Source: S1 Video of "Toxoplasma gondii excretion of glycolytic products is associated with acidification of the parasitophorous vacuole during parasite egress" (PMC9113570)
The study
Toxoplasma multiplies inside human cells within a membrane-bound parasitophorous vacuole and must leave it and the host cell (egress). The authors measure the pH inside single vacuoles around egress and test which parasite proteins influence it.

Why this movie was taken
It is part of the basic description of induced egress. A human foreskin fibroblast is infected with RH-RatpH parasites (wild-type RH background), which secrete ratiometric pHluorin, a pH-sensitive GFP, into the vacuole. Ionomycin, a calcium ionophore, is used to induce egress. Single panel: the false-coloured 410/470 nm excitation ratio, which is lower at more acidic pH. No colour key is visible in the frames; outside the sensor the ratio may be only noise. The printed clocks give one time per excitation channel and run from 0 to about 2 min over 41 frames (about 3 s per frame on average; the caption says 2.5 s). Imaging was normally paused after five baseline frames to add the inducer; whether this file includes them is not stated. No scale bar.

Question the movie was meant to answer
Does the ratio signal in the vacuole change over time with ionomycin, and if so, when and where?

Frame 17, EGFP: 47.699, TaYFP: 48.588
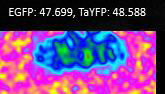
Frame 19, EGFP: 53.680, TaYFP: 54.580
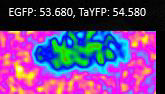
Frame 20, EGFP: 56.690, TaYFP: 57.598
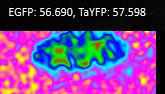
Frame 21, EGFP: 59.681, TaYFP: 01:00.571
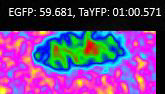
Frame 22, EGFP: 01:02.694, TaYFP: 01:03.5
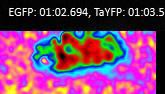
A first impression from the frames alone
A transient lumen ratio fall, with a slow then a steep phase, before the vacuole loses its outline, in a compartment that should be ion-leaky. Seen: the ratio falls broadly from about 48 s, spreads as patches join until 60 s, drops steeply in one 3 s step to 63 s, bottoms at 66 s and reverses as the intermediate zone spreads beyond both ends at 69-72 s. By the companion movies' keys this is acidification. Established: the resting vacuole membrane has pores for small molecules, so protons and buffers should equilibrate with host cytosol. Inference: holding a shift for about 20 s needs a source that outruns the pores, pores that close, or a host cytosol that acidifies too. Possible sources are proton pumping, lactate/H+ export by parasites whose metabolism rises with motility, or released microneme content. The steep step coincides with the first signs of parasite movement, so motility-linked proton export is worth considering. Without calibration, the size of the pH change is unknown.

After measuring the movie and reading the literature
Vacuole turns acidic before parasites burst out
In this one vacuole the compartment holding the parasites becomes more acidic over about 20 seconds, dropping fastest just as its membrane starts to leak; this is the paper's own headline result, and the paper also shows that the surrounding host cell acidifies with it.

Toxoplasma parasites sit in a vacuole whose membrane lets small molecules through. The first reader saw the vacuole's pH ratio fall in two phases before the outline was lost, and asked how a leaky compartment could hold a pH change.

What cannot be tested comes first: this file has one vacuole, no raw channels and no host sensor, so it shows a time course and not a cause.

The fall is real. The vacuole core, in palette rank, holds at 3.10 +/- 0.09 for 45 s, declines from 48 s to 2.20 at 60 s, drops to 1.31 in one frame, reaches 1.11 at 66 s and recovers by about 100 s. Nine of 11 blocks share the steep step; two end blocks fall one frame later. The background does not follow.

One part of the description needs correcting. The authors mark membrane rupture at frame 22, the steep step itself. The interior also rearranges then: pattern correlation drops to 0.34, against 0.84 in a no-motion control. Only the slow leg comes clearly before rupture.

All four vacuoles in the three pH movies fall. S4 is also slow then steep; S2 is too coarsely sampled. In S2 the vacuole passes below background, so sensor dilution cannot cause that fall. The paper reports 10 of 12 natural egress events with a fall.

The source paper already contains the finding. Fig 1E trace d is this vacuole (r=0.994 to my by-eye reading). The paper notes the pores, puts a sensor in the host cytosol and finds host and vacuole falling together, with uninfected cells nearly flat. This meets the reader's own refutation condition: no gradient has to be held across the pores, though something must still acidify the infected cell.

Motility is not required: paralysed wild-type parasites still acidify, while 0 of 225 paralysed vacuoles lacking PLP1 do. V-ATPase loss has no effect. Losing two lactate transporters together weakens the fall, but losing either alone does not, and removing lactate dehydrogenase adds nothing. Amiloride weakens the ionomycin fall, although single exchanger mutants are normal. A mixed source fits best and remains incomplete.

Two small points remain. The two rates are plotted but, in the text I read, not named; S3 Fig looks like one smooth curve, and the 0.9 s between exposures could sharpen the step. The figure's axis equals frame number times 5 s, while the clock gives 3 s and the caption 2.5 s, so by the clock the event is about 1.7 times faster. Neither makes this a new finding.

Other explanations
1. Motility required: 0.05. Against: paralysed wild type still falls (Fig 2A/B, 32 zaprinast and 37 ionomycin CytD vacuoles; Fig 3D). For: rearrangement starts at the steep step here, and motile plp1-null vacuoles do fall.
2. Channel lag (~0.9 s between exposures) or sensor loss distorting the ratio: 0.25 for part of the steep step, 0.04 for the whole fall. For: real rearrangement at f22, black and white spots at f22 and f24, white at f27. Against: slow leg precedes it; 9 of 11 blocks step together; Fig 1D 410 nm dims most at 115-125 s, when the ratio is at minimum or recovering (by eye). The S2 Fig order swap swapped Ca and pH, not 410 and 470, so it does not test this.
3. V-ATPase: 0.03; VHA1 knockdown (21 vacuoles) still falls. NHE1/3/4: 51, 20 and 61 vacuoles still fall. But amiloride reduced the ionomycin drop significantly (23 against 15) though not the zaprinast drop (19 against 11), so another exchanger or an off-target effect stays open: 0.12 for a contribution.
4. Host falls first: 0.3. S3C seems vacuole first, traces cannot be ordered.
5. Direct ionomycin effect on host pH: 0.03; uninfected host nearly flat, and zaprinast and natural egress show the dip.
6. Recovery as re-alkalinisation versus sensor dilution to a higher background: not separable here.

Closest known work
Nearest: PMC9113570 (source, opened): the same vacuole, the same fall, and the host-cytosol, paralysis, PLP1, V-ATPase and FNT tests the reader asked for. Left over as new: only the naming of two rates (n=1 here, similar in S4 and Fig 5B) and the time-axis mismatch.
PMC4223073 (opened at passages): population-level pH fall on ionophore in plp1-null parasites with superecliptic pHluorin, reversed by NH4Cl and partly by DCCD; notes the <1,300 Da free flow. Differs: no single-vacuole timing or absolute pH.
PMC7991638 (opened at passages): FNT1 is the main lactate/H+ transporter in extracellular tachyzoites; no vacuole pH in the passages read.
PMC6294395 (title/abstract only): PLP1 membrane interaction.

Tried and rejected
Display rescaling or drift: background has no matching dip. Repeated/spliced frames: all differ. Bleaching: does not explain fall and recovery. Local outliers: 9 of 11 blocks step. Background mixing as cause: S2 crosses below background. Texture change as a by-product of recolouring: rejected by the no-motion control (0.84 against 0.34). Palette rank to pH by even spacing: read ~0.5-0.7 below Fig 1E, so no pH is quoted from it. First call failed on a missing module. Not possible: raw-channel test of lag and release rate.

